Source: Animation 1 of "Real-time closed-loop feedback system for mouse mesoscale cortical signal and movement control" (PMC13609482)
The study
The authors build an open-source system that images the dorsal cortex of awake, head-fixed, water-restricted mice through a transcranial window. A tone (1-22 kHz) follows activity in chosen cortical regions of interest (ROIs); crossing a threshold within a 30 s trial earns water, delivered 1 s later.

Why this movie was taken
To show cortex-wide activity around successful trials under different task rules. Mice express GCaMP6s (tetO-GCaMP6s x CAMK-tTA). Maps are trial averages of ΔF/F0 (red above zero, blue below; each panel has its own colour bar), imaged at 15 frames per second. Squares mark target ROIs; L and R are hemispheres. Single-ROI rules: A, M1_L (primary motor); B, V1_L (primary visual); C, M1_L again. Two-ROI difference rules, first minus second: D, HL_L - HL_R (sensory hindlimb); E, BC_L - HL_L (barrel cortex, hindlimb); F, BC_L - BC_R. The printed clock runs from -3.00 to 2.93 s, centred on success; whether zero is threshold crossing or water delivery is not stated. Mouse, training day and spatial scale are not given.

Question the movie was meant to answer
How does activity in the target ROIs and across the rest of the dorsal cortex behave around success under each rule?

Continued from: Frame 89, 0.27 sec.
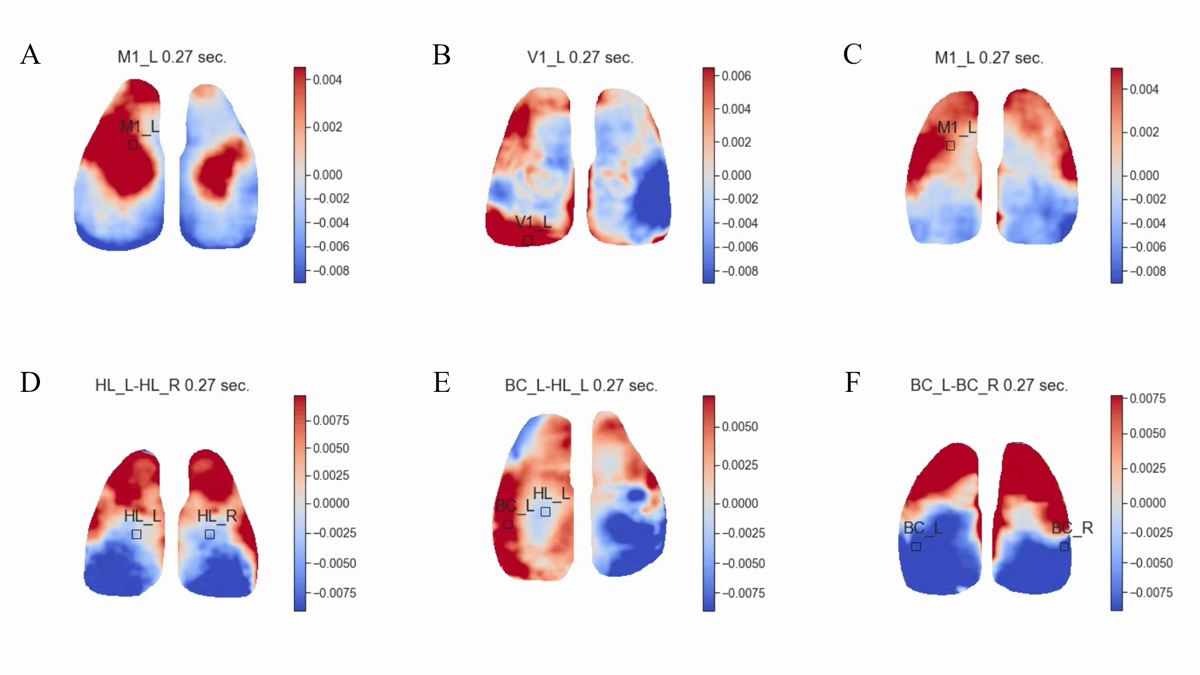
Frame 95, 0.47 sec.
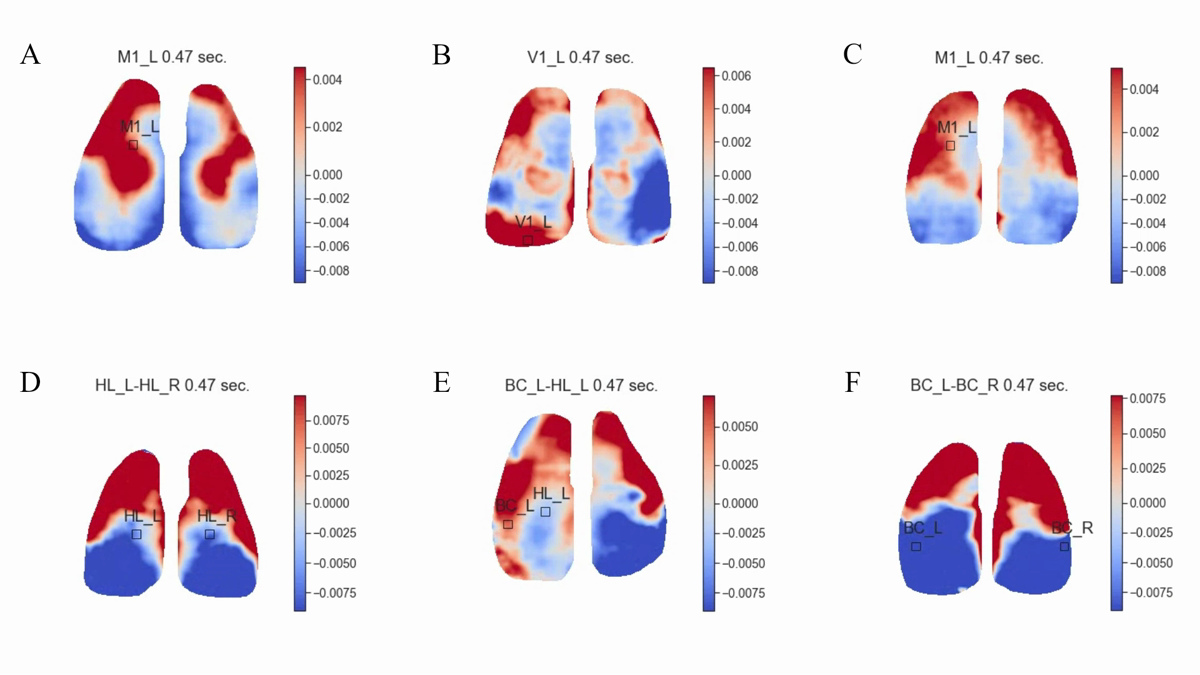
The frontal recruitment seen in F and D now spreads to E. Right frontal-lateral cortex climbs to the top of the scale within about 0.2 s, left medial frontal cortex follows, and the left lateral band recedes toward its front end. BC_L falls from saturation to about 0.5% while HL_L sinks to about -0.35%, so the rewarded difference stays close to 0.9%.

A and C show milder versions. In A, right frontal-lateral cortex joins the right sensorimotor focus while medial cortex falls, leaving M1_L still high. C becomes more symmetric as right lateral cortex rises, with M1_L slipping only slightly. Staggered onsets across rules suggest a shared behaviour with variable latency, perhaps licking: anticipatory if zero is crossing, consummatory if it is delivery.

D's posterior cortex now fills the floor, and both hindlimb areas sink with it to about -0.65%, still with no difference between them. F has plateaued, and B keeps its V1_L activity with little change.

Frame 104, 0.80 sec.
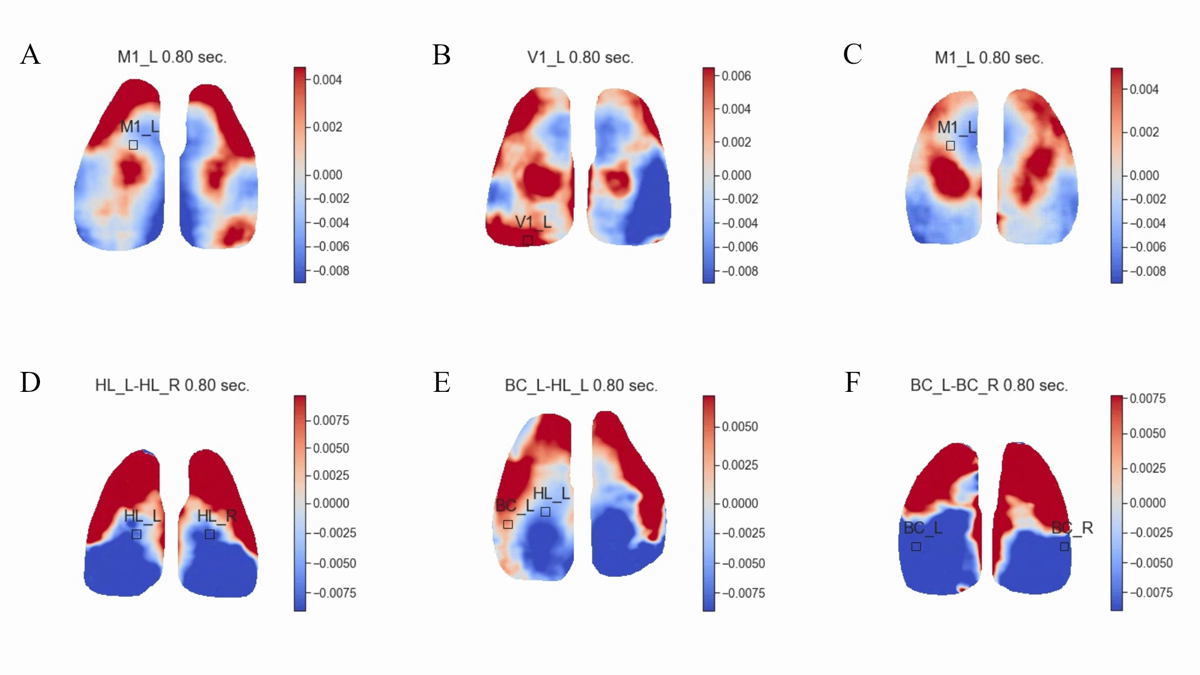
Bilateral sensorimotor foci now outlast or replace activity at the M1 target, probably in limb cortex. In C, frontal-lateral activity fades while a compact focus behind M1_L grows to saturation, and a weaker right counterpart follows shortly after; M1_L falls to weakly positive. B also gains paired central foci, larger on the left, while V1_L stays high. Limb or postural movement could recruit matching areas of both hemispheres through shared thalamic and callosal drive, but movement is not shown.

A differs: its central foci are mainly what remains as the broad M1 peak contracts, and M1_L drops from saturation to about zero or slightly below. Frontal cortex stays active, so target activity ends separately from the wider frontal event. A new right posterior-lateral focus also rises.

In E, left posterior cortex sinks deeply and carries HL_L down to about -0.6%, while BC_L dips and then turns back up to about 0.4%. The rewarded difference therefore widens slightly, to about 1%, now mostly through HL_L falling, even as E moves closer to the front-back pattern in D and F. Those two have plateaued, consistent with a sustained shared state.

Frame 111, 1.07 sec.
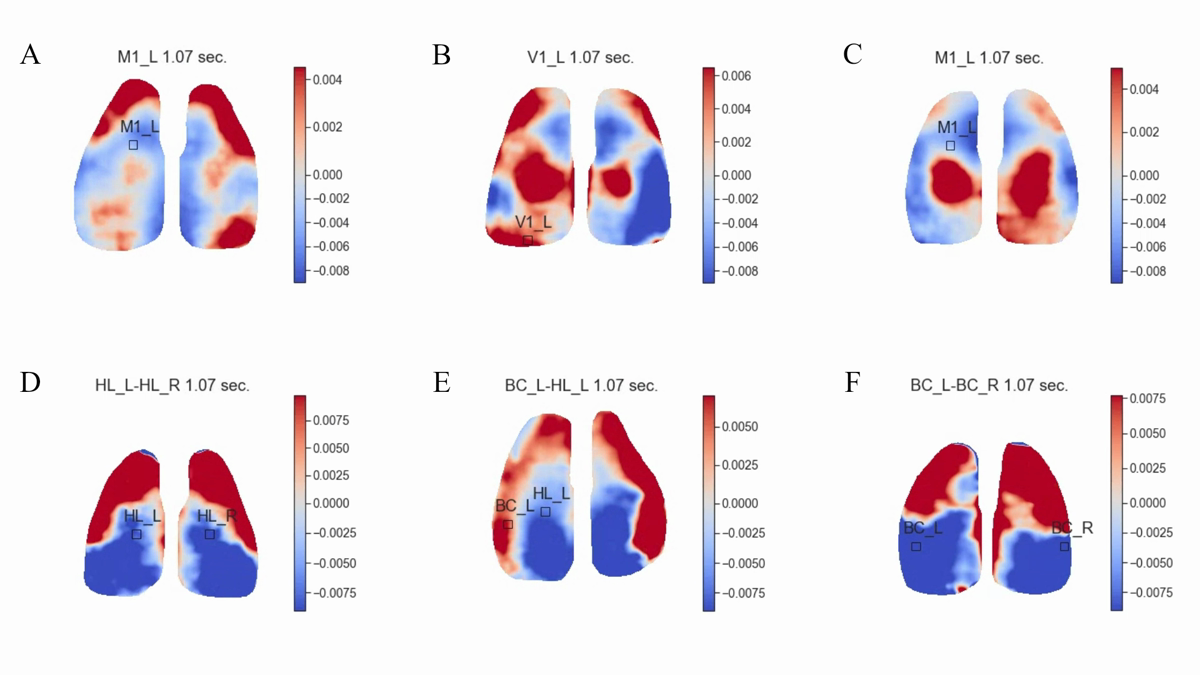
M1_L itself takes the same course in both M1 averages, falling to about -0.4% in A and C alike, while the surrounding sensorimotor cortex diverges. In C, the right central focus expands backward to match and then exceed the left, making a strong bilateral pair, while lateral cortex falls below zero with M1_L. B's paired foci also enlarge, and its V1_L band thins but stays positive. In A, both central foci fade to weakly positive as the right posterior-lateral focus saturates. Limb or postural movement remains a plausible source in B and C. The decay in A shows that it is not a fixed consequence of success, and D's negative hindlimb areas fit that view.

In E, BC_L recovers to saturation while HL_L sinks to about -0.8% and left frontal-lateral activity wanes, so the rewarded difference widens to about 1.5%. Right lateral cortex expands backward too, suggesting bilateral lateral recruitment, perhaps whisker or orofacial input.

D and F hold their front-back pattern, with slight posterior-medial recovery. No synchronous shift marks 1 s, so the meaning of zero remains unresolved.

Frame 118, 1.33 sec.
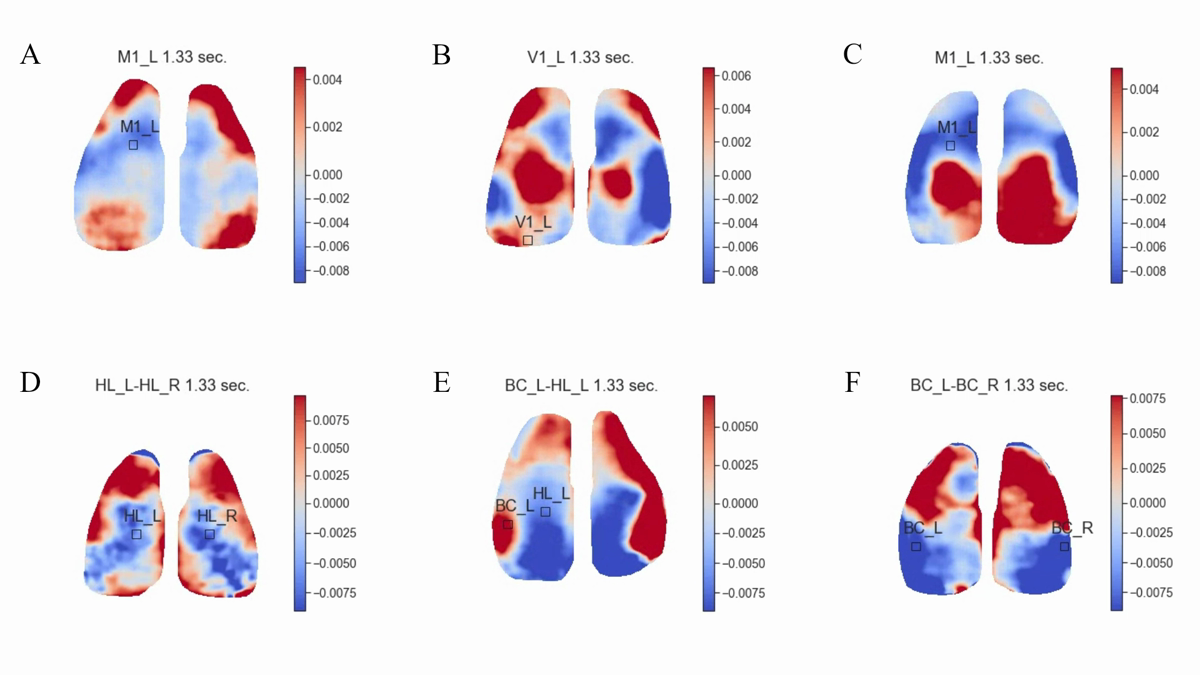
In D, the sustained front-back pattern starts to break down. The posterior deficit fragments over both hemispheres from about 1.13 s and frontal activity retreats, first near the midline, while HL_L and HL_R stay below zero with no rewarded difference. F loosens more slowly, mainly in posterior-medial cortex, with BC_L and BC_R still low. F entered this state first but D leaves it faster, so its duration is not fixed; a behaviour such as licking ending at different times could explain that. Negative rims growing at the frontal poles suggest some brain motion.

M1_L keeps sinking in both M1 averages, to about -0.6% in A and -0.7% in C, so the former target is now among the less active regions of each map. In C, the right central focus spreads backward to fill most of posterior cortex, and the left expands less. This now extends beyond limb cortex, probably into parietal and visual areas. In A, left posterior cortex rises opposite the right focus as the central foci vanish, perhaps through visual or arousal-related drive.

B's V1_L fades toward zero while its central foci persist, separating target activity from sensorimotor activity. In E, a focus concentrates beside BC_L, maintaining the rewarded difference.

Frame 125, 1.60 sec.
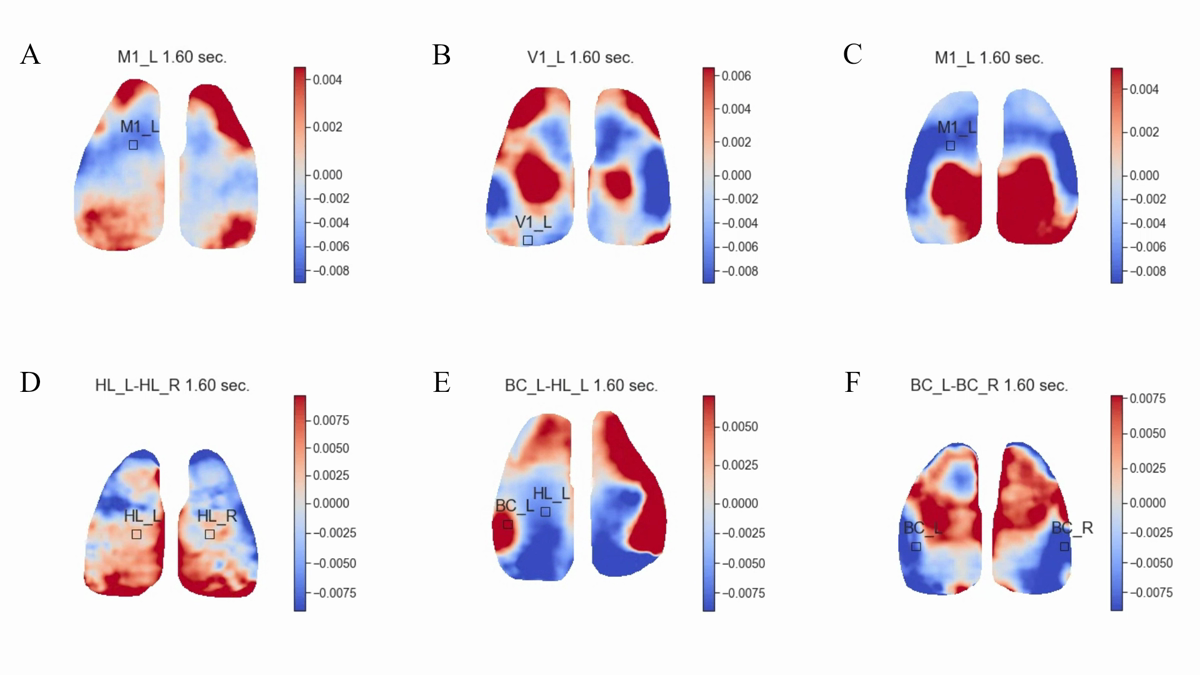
In D, the front-back state flips rather than simply relaxing. Frontal cortex drops from saturation to near or below zero, lowest on the right and left frontal-lateral side, while posterior cortex turns positive. Most of this happens between 1.40 and 1.53 s, and HL_L and HL_R rise together to about zero or slightly above, so shared activity returns without a rewarded difference. Posterior firing could resume as a movement ends, but the frontal fall is quick for GCaMP6s decay. The opposite-signed rims, negative at the front and positive at the rear, suggest brain displacement contributes, and removal of the cortex-wide signal would make front and back mirror each other. F follows more slowly: its frontal activity thins and retreats backward while BC_L and BC_R stay low.

In C, left posterior cortex catches up with the right, turning the staggered spread into a nearly symmetric parietal-visual event. M1_L bottoms out in both M1 averages, near -0.6% in A and -0.8% in C, a low relative to the rest of cortex that need not be active suppression. A's left posterior rise also continues as the right focus shrinks slightly. B's V1_L slips below zero beside persistent central foci, whereas E keeps BC_L above HL_L.

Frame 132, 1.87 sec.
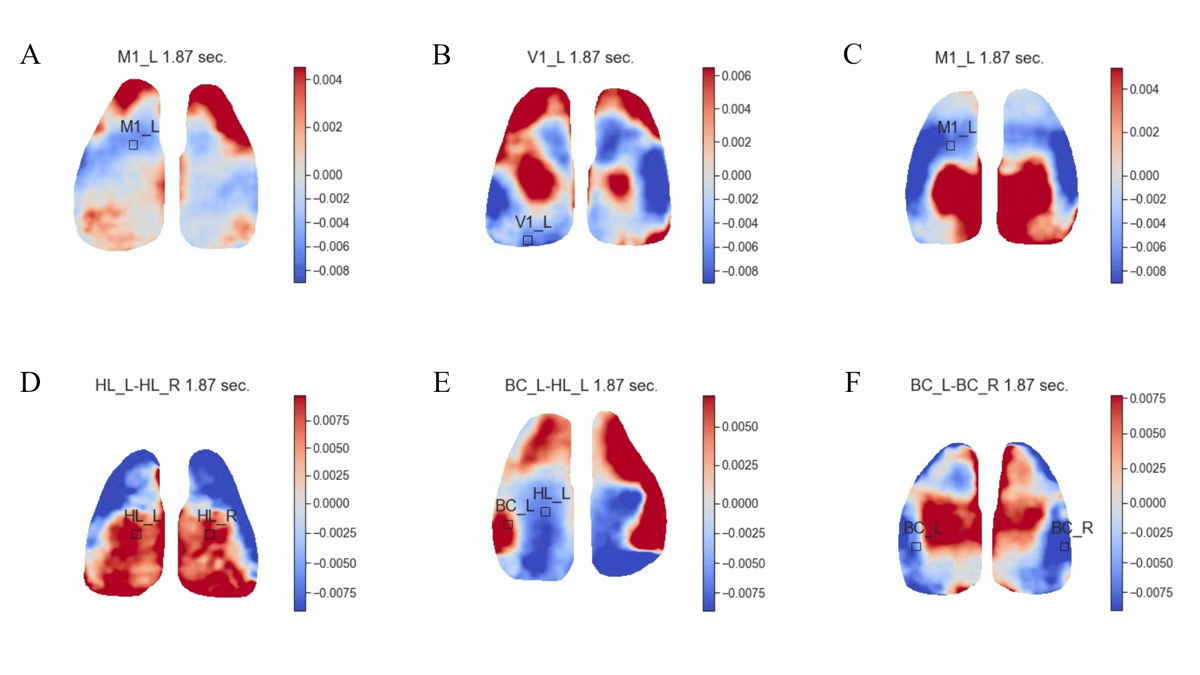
In D, the reversal builds into a strong mirror image of the earlier front-back state. Posterior and hindlimb cortex climb steadily on both sides as frontal cortex sinks to the floor. HL_L and HL_R rise together to the top of the scale, HL_L arriving a fraction of a second earlier, so shared drive dominates any rewarded difference. The progressive, broad rise across cortex well inside the edges gives neuronal recruitment more weight than the last note did, perhaps from postural or limb movement. Branching pale streaks on the right suggest vessels also contribute, and the frontal fall could be partly hemodynamic or a consequence of removing the cortex-wide signal.

F's frontal activity fades, leaving central foci, larger on the left, that probably include limb cortex. Posterior cortex recovers and BC_L becomes less negative than BC_R, a lead arising without activation above baseline.

A's posterior event decays on both sides while frontal activity persists. C's posterior activity starts receding at the right lateral edge. B's V1_L falls further as its central foci shrink slightly. E keeps BC_L above HL_L as its focus shrinks.

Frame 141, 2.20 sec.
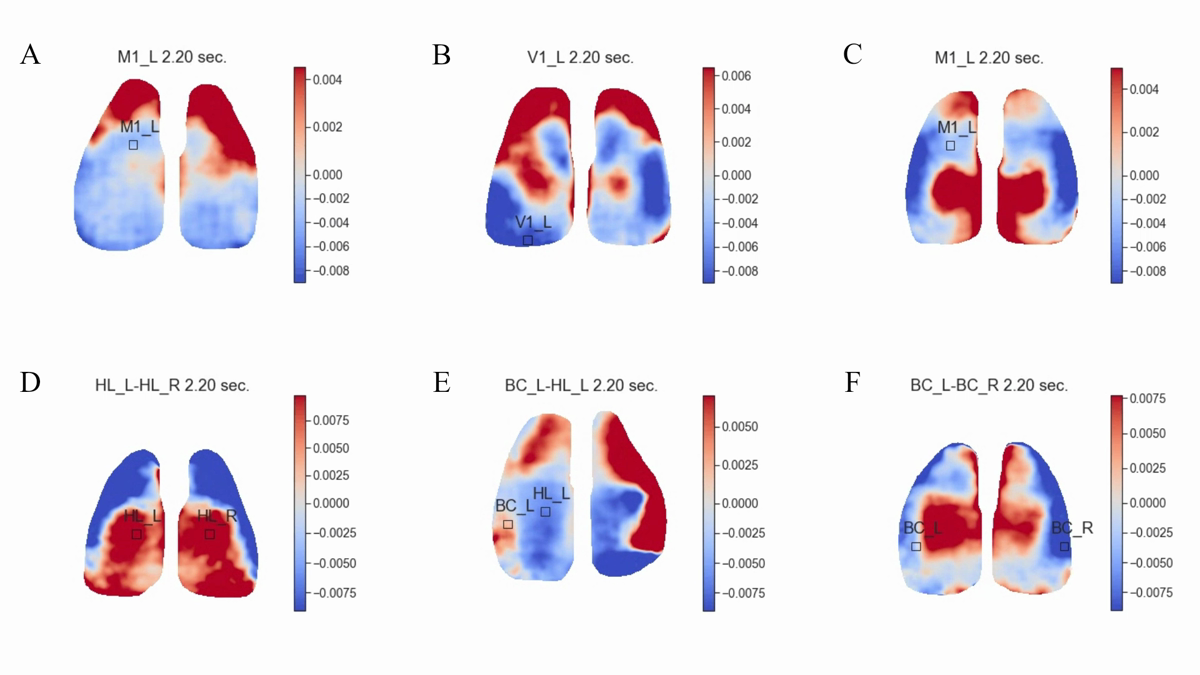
In E, left barrel cortex ends its sustained episode while right lateral cortex stays saturated. The focus beside BC_L shrinks steadily toward the lateral edge, leaving BC_L at about 0.2%. HL_L stays deep at about -0.7%, so a rewarded difference near 0.9% remains, now carried mainly by low HL_L rather than BC_L activity. The smooth decline fits GCaMP6s decaying after spiking subsides. The separate endings weaken the earlier idea of one bilateral whisker or orofacial input.

In D, shared drive holds: both hindlimb areas stay saturated, hiding any difference between them, as the remaining frontal cortex sinks to the floor. The right-side streaks mostly fill in, consistent with broad neuronal recruitment, though hemodynamic signal remains possible.

A's posterior event is now gone, while frontal activity spreads backward on the right. C's parietal-visual activity contracts toward the midline and central foci as left medial frontal cortex rises. M1_L recovers part of its deficit in both A and C, to about -0.3%. B's left posterior cortex, including V1_L, falls to the floor and its central foci weaken. In F, BC_L recovers further while BC_R stays low.

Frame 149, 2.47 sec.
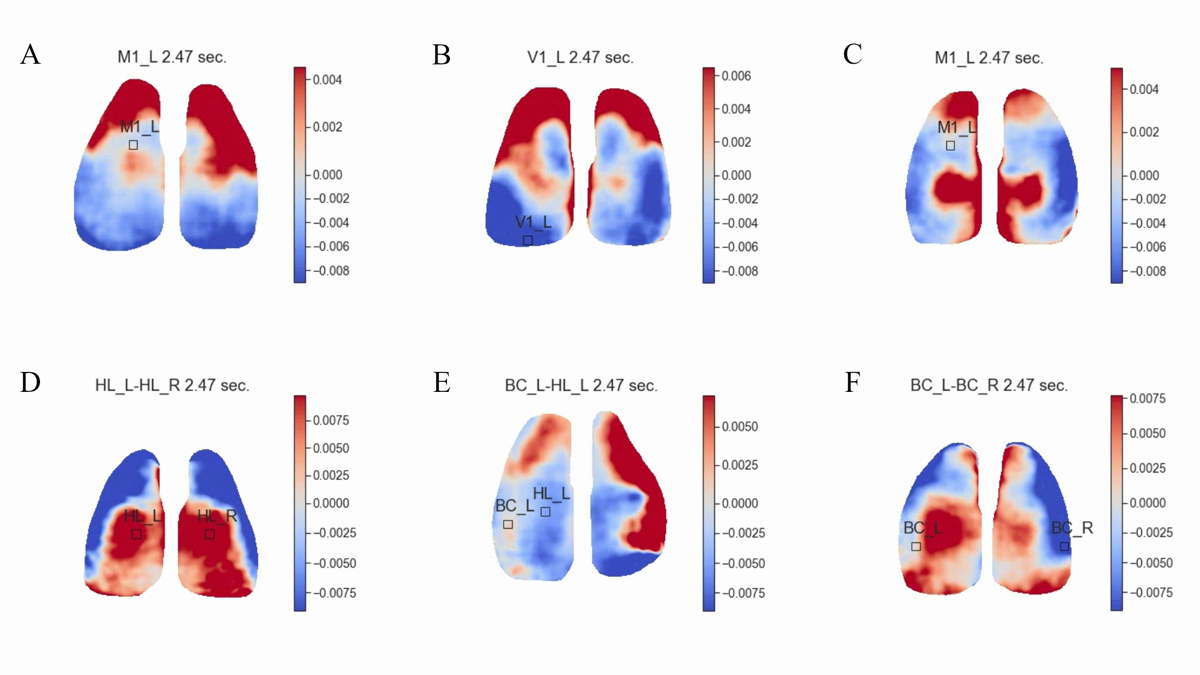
In F, the cortex moves toward the mirror-image state D entered earlier: posterior cortex rises on both sides, reaching saturation in patches near the rear border, while lateral frontal cortex stays low. The central foci fade at the same time, faster on the right, so the posterior rise is not simply their backward spread. A shared behavioural transition at different latencies could explain why F again trails D, though rear-edge motion may contribute. BC_L climbs to near zero while BC_R stays at the floor, so the difference still arises without BC_L activation.

The central sensorimotor foci weaken in B and contract in C, where parietal-visual activity also recedes; this smooth loss fits GCaMP6s decay after reduced spiking. B's V1_L remains at the floor. In A, M1_L climbs from about -0.3% to zero as a weak new focus forms just behind it, right frontal-lateral activity spreads and posterior cortex falls, so renewed frontal and sensorimotor drive is bringing the target back with it.

E's BC_L fades toward zero and right lateral activity begins retreating at its rear; HL_L also rises, to about -0.5%, so their difference narrows. D largely plateaus, with slight left posterior decay.

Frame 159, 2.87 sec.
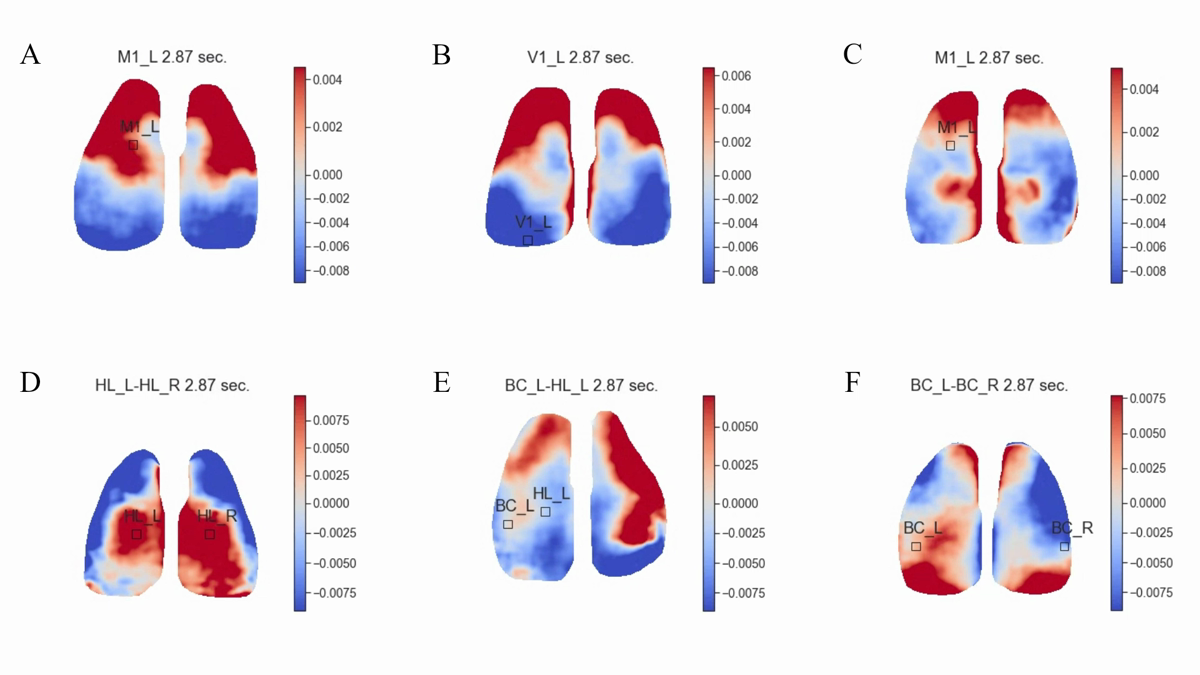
In A, motor cortex is recruited again as frontal activity spreads backward on both sides and joins the weak focus behind M1_L. M1_L climbs from near zero to the top of the scale as posterior cortex sinks to the floor. The bilateral spread favours movement-related drive, perhaps licking, over selective control of M1_L. B and C shift the same way more weakly: B's central foci disappear and its right posterior cortex falls, while C's foci shrink as frontal cortex rises, bringing M1_L just above zero. A and B now closely resemble their opening maps (spatial correlations of about 0.9), suggesting a recurring state not specific to success.

In F, posterior cortex saturates bilaterally as the central foci fade. BC_L turns positive, so the rewarded difference now includes BC_L activation, but BC_R also lifts quickly off the floor to about -0.4%, narrowing the lead. D's left posterior cortex decays before its right, though both hindlimb areas stay high. E's right lateral activity retreats further at its rear; BC_L settles at zero as HL_L recovers to about -0.2%, leaving little difference.

